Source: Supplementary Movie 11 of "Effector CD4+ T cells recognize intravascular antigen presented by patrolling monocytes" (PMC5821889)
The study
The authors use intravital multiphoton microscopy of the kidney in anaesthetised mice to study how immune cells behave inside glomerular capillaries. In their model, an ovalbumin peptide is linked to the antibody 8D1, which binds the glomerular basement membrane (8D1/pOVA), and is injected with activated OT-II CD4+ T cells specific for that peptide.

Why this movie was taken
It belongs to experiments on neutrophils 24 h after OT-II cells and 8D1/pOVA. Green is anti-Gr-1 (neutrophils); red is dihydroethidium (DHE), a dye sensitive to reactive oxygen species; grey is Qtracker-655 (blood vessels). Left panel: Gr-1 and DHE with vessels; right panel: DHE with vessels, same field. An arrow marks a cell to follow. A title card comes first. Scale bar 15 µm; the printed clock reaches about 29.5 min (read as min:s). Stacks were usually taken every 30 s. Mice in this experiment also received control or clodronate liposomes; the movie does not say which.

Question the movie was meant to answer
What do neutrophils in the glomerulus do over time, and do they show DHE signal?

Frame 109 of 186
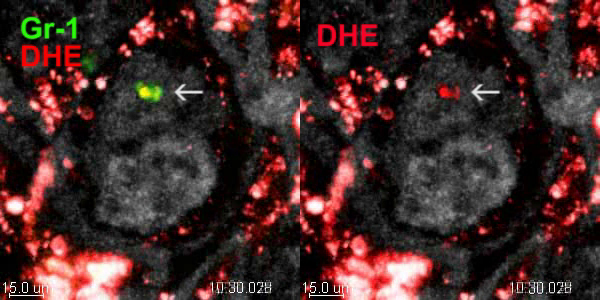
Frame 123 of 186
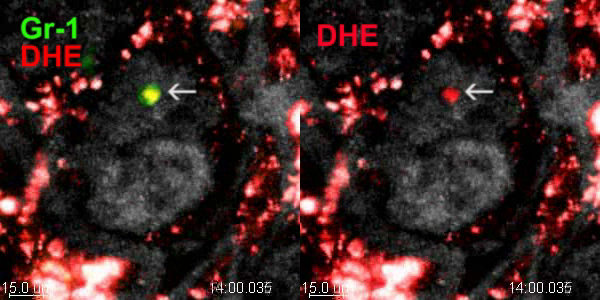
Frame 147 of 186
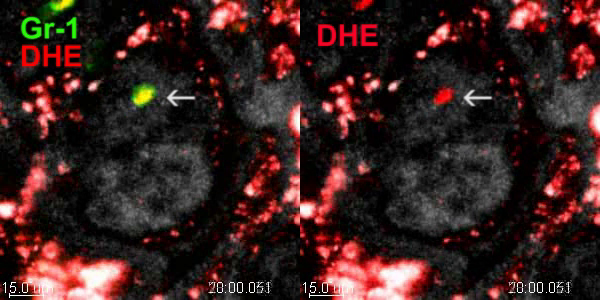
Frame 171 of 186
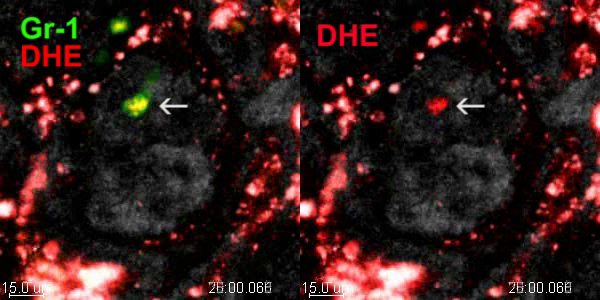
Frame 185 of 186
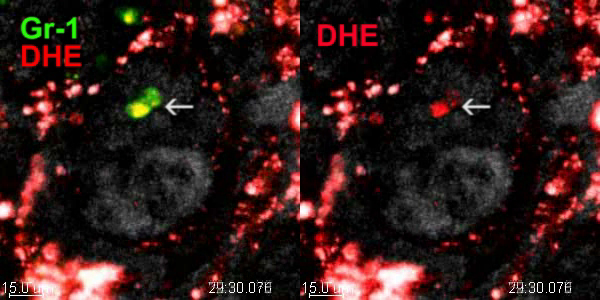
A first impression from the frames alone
A DHE-low Gr-1-positive strand brightens and joins the DHE-high neutrophil as a second lobe. Frames show a dim Gr-1 strand near the marked cell at 26:00. It persists at 26:30 and 28:00 and becomes a distinct lobe against the cell by 29:30, with much less DHE than the body. The body keeps its own Gr-1 and DHE. Inference: a second, less oxidised neutrophil may be pairing with the retained one, which could mean local recruitment or that DHE load increases with time spent in the tuft. A broad pseudopod or uropod, with the nucleus kept in the body, fits nearly as well.

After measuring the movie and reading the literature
A second Gr-1 cell probably meets the neutrophil
In one encounter at the very end of one movie, a dim immune-cell signal appears about 13 micrometres from the marked neutrophil, brightens and ends up against it; it is probably a second cell, but the claim that it is less oxidised rests on two time points and is weak.

The tests that would settle this finding (the z-stack, a membrane outline, a nucleus count, and whether the lobe later leaves or retracts) cannot be run on this movie. What follows is one event in one movie.

Neutrophils retained in glomerular capillaries crawl, and some oxidise DHE. Late in this movie a dim Gr-1 patch appears beside the marked neutrophil. It is absent at 25:30 and present in all eight time points from 26:00 to 29:30. It is joined by a dim bridge at 26:00 and 27:30 at usual cuts, but stands apart in three of eight time points (two to six, depending on the cut). Its centre stays about 13 um from the body for three minutes, then comes to 8 um. Its Gr-1 signal rises nearly fivefold, to half that of the body, while the body keeps its own until the last 30 s. Before the event, only three of forty time points had any detached signal nearby, all small.

A second Gr-1+ cell entering the plane is the best reading, about two in three. The main rival, about one in four, is a protrusion of the same neutrophil: the bridges, a DHE-free tail on the opposite side and the last step, when the body loses Gr-1 as the lobe gains it, all suit that. With a 6 um z-step, touching cannot be told from overlap in depth, and a small axial shift is not excluded.

The oxidation claim is weaker. While the patch is dim, its lack of DHE means little, since equally dim pixels of the marked cell have almost none. Two of eight time points are informative, and both are low for their Gr-1. But at 29:30 the lobe carries its own DHE focus, and its DHE is rising. The marked cell itself had equally DHE-poor edges in four of forty earlier time points. Whether neutrophils recruit each other, or gain DHE with dwell time, is untested.

The paper does not show the event: Fig. 8b has one Gr-1 cell and stops at 22.5 min, and Supplementary Fig. 4e gives dwell times only. It is also unsurprising. Fig. 5e puts DHE-positive cells at about 44% of adherent neutrophils, so a DHE-low neighbour is expected, and Gr1+ Ly6G+ cells are known to cluster in kidney capillaries under another stimulus (PMC3898614). No other movie of the paper, by its description, pairs these stains. I rate it as an ordinary encounter, cut off by the end of the movie.

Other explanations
1) Protrusion of the same neutrophil (pseudopod or uropod with nucleus left behind), about 25%. For: bridge at 26:00 and 27:30; a DHE-free Gr-1 tail of the body on the other side at 27:30-29:00; oxidised DHE is largely nuclear (established knowledge); DHE-poor edges of the same cell earlier in 4 of 40 time points; body loss and lobe gain at the last step. Against: detached patch, centroid 13 um away for 3 min, net Gr-1 gain, own DHE focus. Part of the cell lying out of plane could still explain the gain.
2) Focus or axial motion uncovers a cell that was already there, about 10%. Field correlation 0.72-0.76 and shifts of 3 px or less in the last 9 time points, but this does not exclude small axial drift. Compression, bleed-through and bleaching do not fit a coherent patch that brightens over 8 time points.
3) Identity variant within the two-cell reading: Gr-1-dim monocyte (RB6-8C5 also binds Ly6C, established knowledge), perhaps one fifth of it. Lobe peak about 172 against about 220-240; partial focus explains the same dimness.

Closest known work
Nearest opened: PMC3898614 (passages): Gr1+ Ly6G+ cells crawl and cluster inside mouse kidney capillaries near patrolling monocytes under a TLR7 stimulus. Same: intravascular kidney neutrophils coming together. Different: stimulus; no DHE or followed pair in the passages read. Left as new: only one two-colour example of an unequal-DHE pairing, unproven.
PMC5821889 (source, opened in passages): same movie; DHE+ fraction counted, pairing not described.
PMC10909409 (opened, passages): about 10 neutrophils per hour adhere per untreated glomerulus, about 3.5 min dwell; so a second arrival is ordinary.
PMC9134083 (opened, passages): glomerular neutrophil adhesion and dwell; no pairing in those passages.
PMC4192594 (opened, passages): crawling in skin capillaries.
PMC5024581: tried from memory, unavailable, not relied on.

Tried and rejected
My first distance (9-10 um) was biased by body edge and is withdrawn for 12.6-14.4 um. Start at frame 169: not present at 25:30. Raw DHE comparison: replaced by equal-Gr-1 calibration because dim pixels never show much DHE. Sector counts in a check include body edge and are not used. Detachment depends on the cut (2-6 of 8). Summed intensities come from a display-scaled, compressed movie with 0-9% of green cell pixels saturated. Searches found no direct report of neutrophil pairing in glomeruli; the search sees titles and abstracts only.

